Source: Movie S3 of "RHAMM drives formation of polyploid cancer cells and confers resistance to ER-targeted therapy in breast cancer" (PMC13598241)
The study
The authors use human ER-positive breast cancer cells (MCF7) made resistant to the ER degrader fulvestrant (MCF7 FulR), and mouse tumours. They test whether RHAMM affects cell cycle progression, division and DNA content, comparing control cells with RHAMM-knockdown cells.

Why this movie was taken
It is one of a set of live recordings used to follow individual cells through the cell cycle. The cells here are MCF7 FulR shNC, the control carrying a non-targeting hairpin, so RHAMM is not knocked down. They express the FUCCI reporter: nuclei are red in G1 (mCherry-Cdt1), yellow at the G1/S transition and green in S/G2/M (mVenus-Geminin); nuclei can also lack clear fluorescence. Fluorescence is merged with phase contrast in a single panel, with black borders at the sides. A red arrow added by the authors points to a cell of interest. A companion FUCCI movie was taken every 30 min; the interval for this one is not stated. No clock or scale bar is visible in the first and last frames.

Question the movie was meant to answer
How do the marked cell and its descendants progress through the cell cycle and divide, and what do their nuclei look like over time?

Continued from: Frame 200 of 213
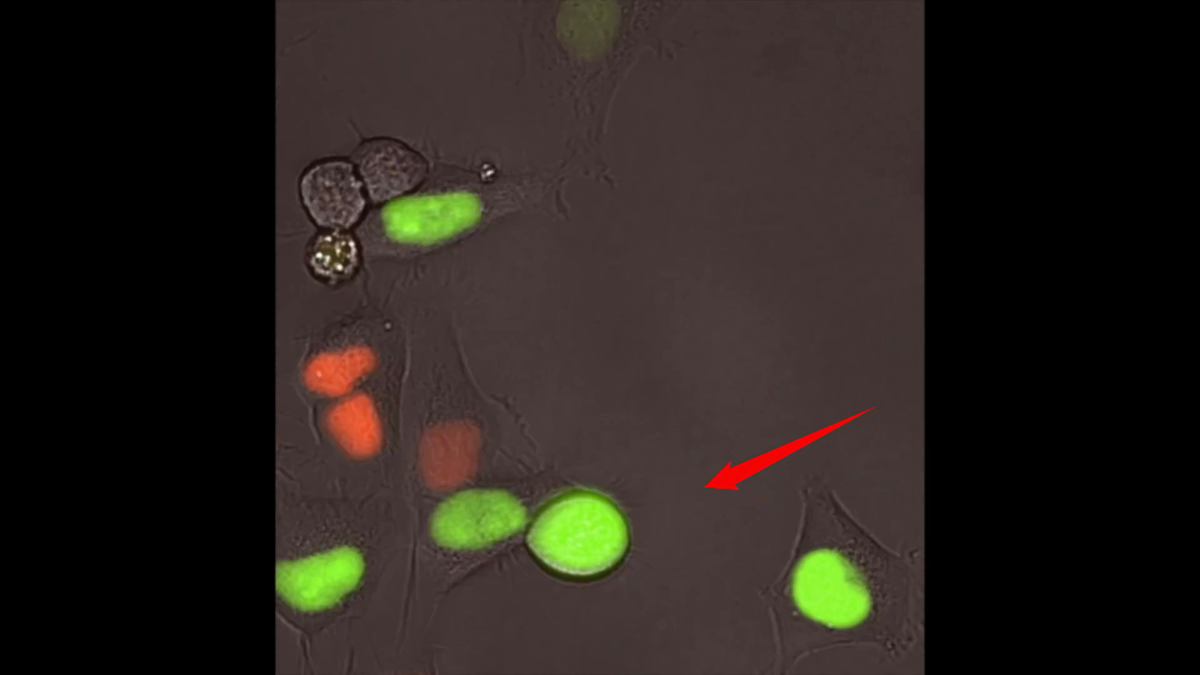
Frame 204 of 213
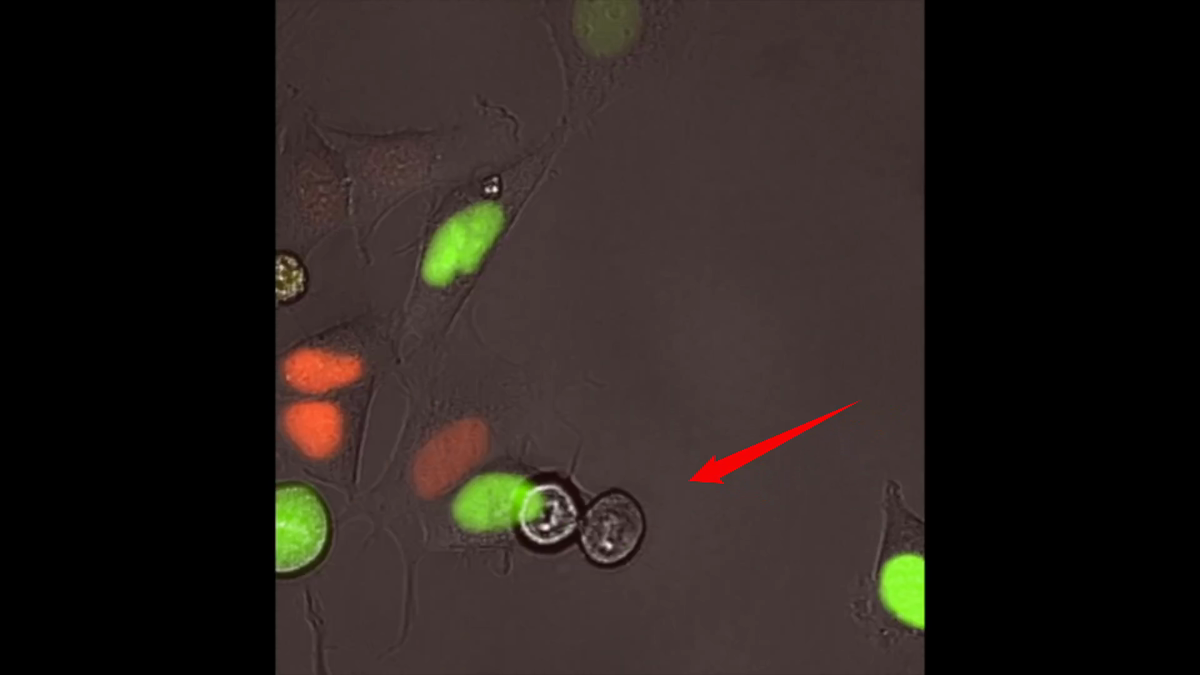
The marked daughter completes mitosis with a two-way division, so its heavily lobed nucleus did not stop it from dividing. Within one recorded step, the Geminin-filled sphere becomes two rounded daughters of similar size meeting at a narrow contact. Neither shows clear Geminin of its own, so APC/C has presumably been activated and destroyed it; the signal at the edge of one daughter belongs to the neighbour's overlapping nucleus. This outcome fits a bipolar spindle, but anaphase was not captured. The irregular internal texture may include condensed chromatin, so equal segregation, micronuclei and abscission cannot be judged.

The upper cell's daughters flatten in the same step and show faint nuclear Cdt1, marking early G1. A Geminin-positive neighbour at the edge of view rounds up with Geminin throughout its body, showing envelope breakdown and mitotic entry. The upper-edge cell's weak, mostly Geminin signal barely changes, as expected if it has just entered S phase and the reporter is building slowly. The paired Cdt1-rich nuclei separate a little, but shared cytoplasm remains possible.

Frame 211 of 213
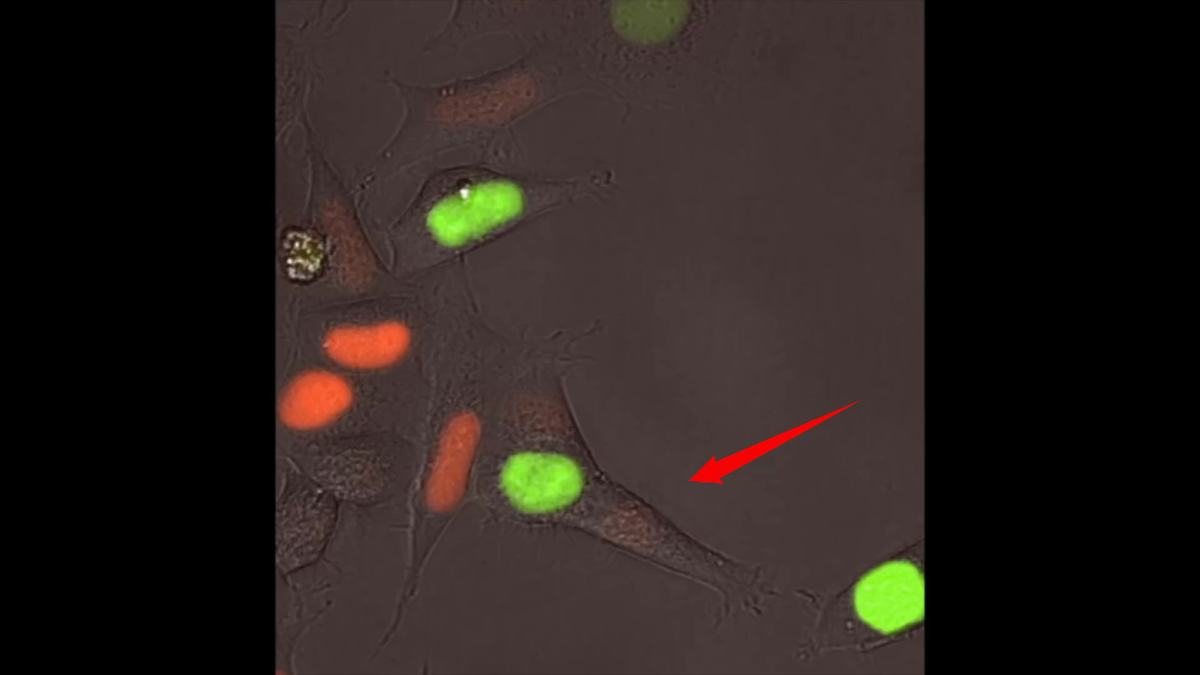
The marked cell's two daughters leave mitosis and enter early G1, each with one visible rebuilt nucleus. The outer daughter flattens first on open substrate while its sister stays rounded over the neighbour's Geminin-positive nucleus; one recorded step later the sister has also spread. More room for adhesion may explain the outer cell's lead. Both nuclei now show faint Cdt1 without Geminin, so Cdt1 is accumulating again while APC/C probably keeps Geminin low. The mother's multilobed nuclear shape is not evident in either daughter, as expected if envelopes rebuild around separated chromosomes, but the faint signal could hide micronuclei, and DNA content is unknown.

The mitotic cell at the edge divides into two Geminin-negative daughters, which flatten by the next step. The isolated Geminin-positive cell contracts and re-spreads with its nucleus intact, so this was not mitosis. The earlier upper daughters gain Cdt1 modestly. The Cdt1-rich pair's nuclei still lie side by side, their narrow gap no wider than it has swung before, and no cell boundary shows between them. A binucleate cell left by failed cytokinesis therefore remains as plausible as two crowded sisters.

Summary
These fulvestrant-resistant MCF7 cells, with RHAMM intact, keep cycling asynchronously. Cdt1 accumulates in G1 and is lost as S phase begins; Geminin rises through S/G2 and disappears at mitotic exit, presumably through APC/C activity. The interval is not stated, so times are frame numbers.

The marked cell begins in S/G2 (frame 1), rounds up and divides in two by frame 13. Its daughters flatten by frame 16. The followed daughter has a round nucleus and weak Cdt1 at frame 31, and its nucleus becomes notched by frame 46. Its reporter signal turns mixed by frame 88, and Geminin alone remains by frame 110. It stays in S/G2 with a deeply lobed nucleus, enters mitosis by frame 200, divides by frame 204, and leaves two early-G1 daughters by frame 211.

Several neighbours enter S phase between about frames 31 and 121, so long Cdt1-rich periods were not permanent arrest in those cells. Several also divide.

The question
The movie answers this partly. One lineage is clear: division by frame 13, G1 through about frame 80, G1/S around frames 88–110, S/G2 until about frame 196, and a second two-way division at frames 200–204. About 50 recorded steps separate the divisions. If they are 30 min apart, as in the companion movie whose steps fall on nearly the same frames, the cycle lasts about 25 h, with about 10 h before the mixed signal; this interval is an assumption. The nucleus is rebuilt round, then becomes notched (46), C-shaped (80–88) and rosette-like (170–185). Both granddaughters show one visible, faint nucleus (211).

The other first-generation daughter could not be followed with certainty after frame 24. Spindle shape, chromosome segregation, micronuclei and DNA content remain unresolved. One control lineage cannot show what RHAMM does.

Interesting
1. The followed nucleus lobulates during interphase around granular cytoplasm, yet the cell divides in two (46–204). At frame 170 the two most lobed nuclei are also the largest, about 1.4 times the projected area of smooth S/G2 neighbours, so extra DNA is possible; but the marked cell's smooth-nucleated mother was nearly as large (frame 1), so size alone does not explain lobing. Lobed rosettes also appear in polyploid cells of the companion control movies, where one divides into more than two cells, whereas the followed knockdown cell keeps a mostly oval nucleus. These are single examples. Microtubules may indent a soft envelope; in HL-60 cells disrupting them prevents induced lobulation (PMC516025). The lobing is certain, its cause a guess. DNA quantification, lamin and centrosome imaging and brief microtubule disruption, in matched control and knockdown cells, would test it.

2. Geminin-positive cells at the free edge contract and re-spread without dividing (95–121; another near 211). This could reflect actomyosin contraction or loss of adhesion. Confidence is fairly high that these were not mitoses, low on cause. Myosin and adhesion reporters with ROCK inhibition would test it.

3. An edge cell stays rounded for three recorded time points (140–148) and splits (151), but both nuclei soon lie in what looks like one outline (163–170). Two nuclei there, probably the same pair, stay side by side without a visible boundary to frame 211. Failed cytokinesis would leave a binucleate cell, the route to polyploidy the authors report in a companion control movie; crowded sisters are equally possible. Confidence is low to moderate. A membrane marker and DNA quantification would decide.

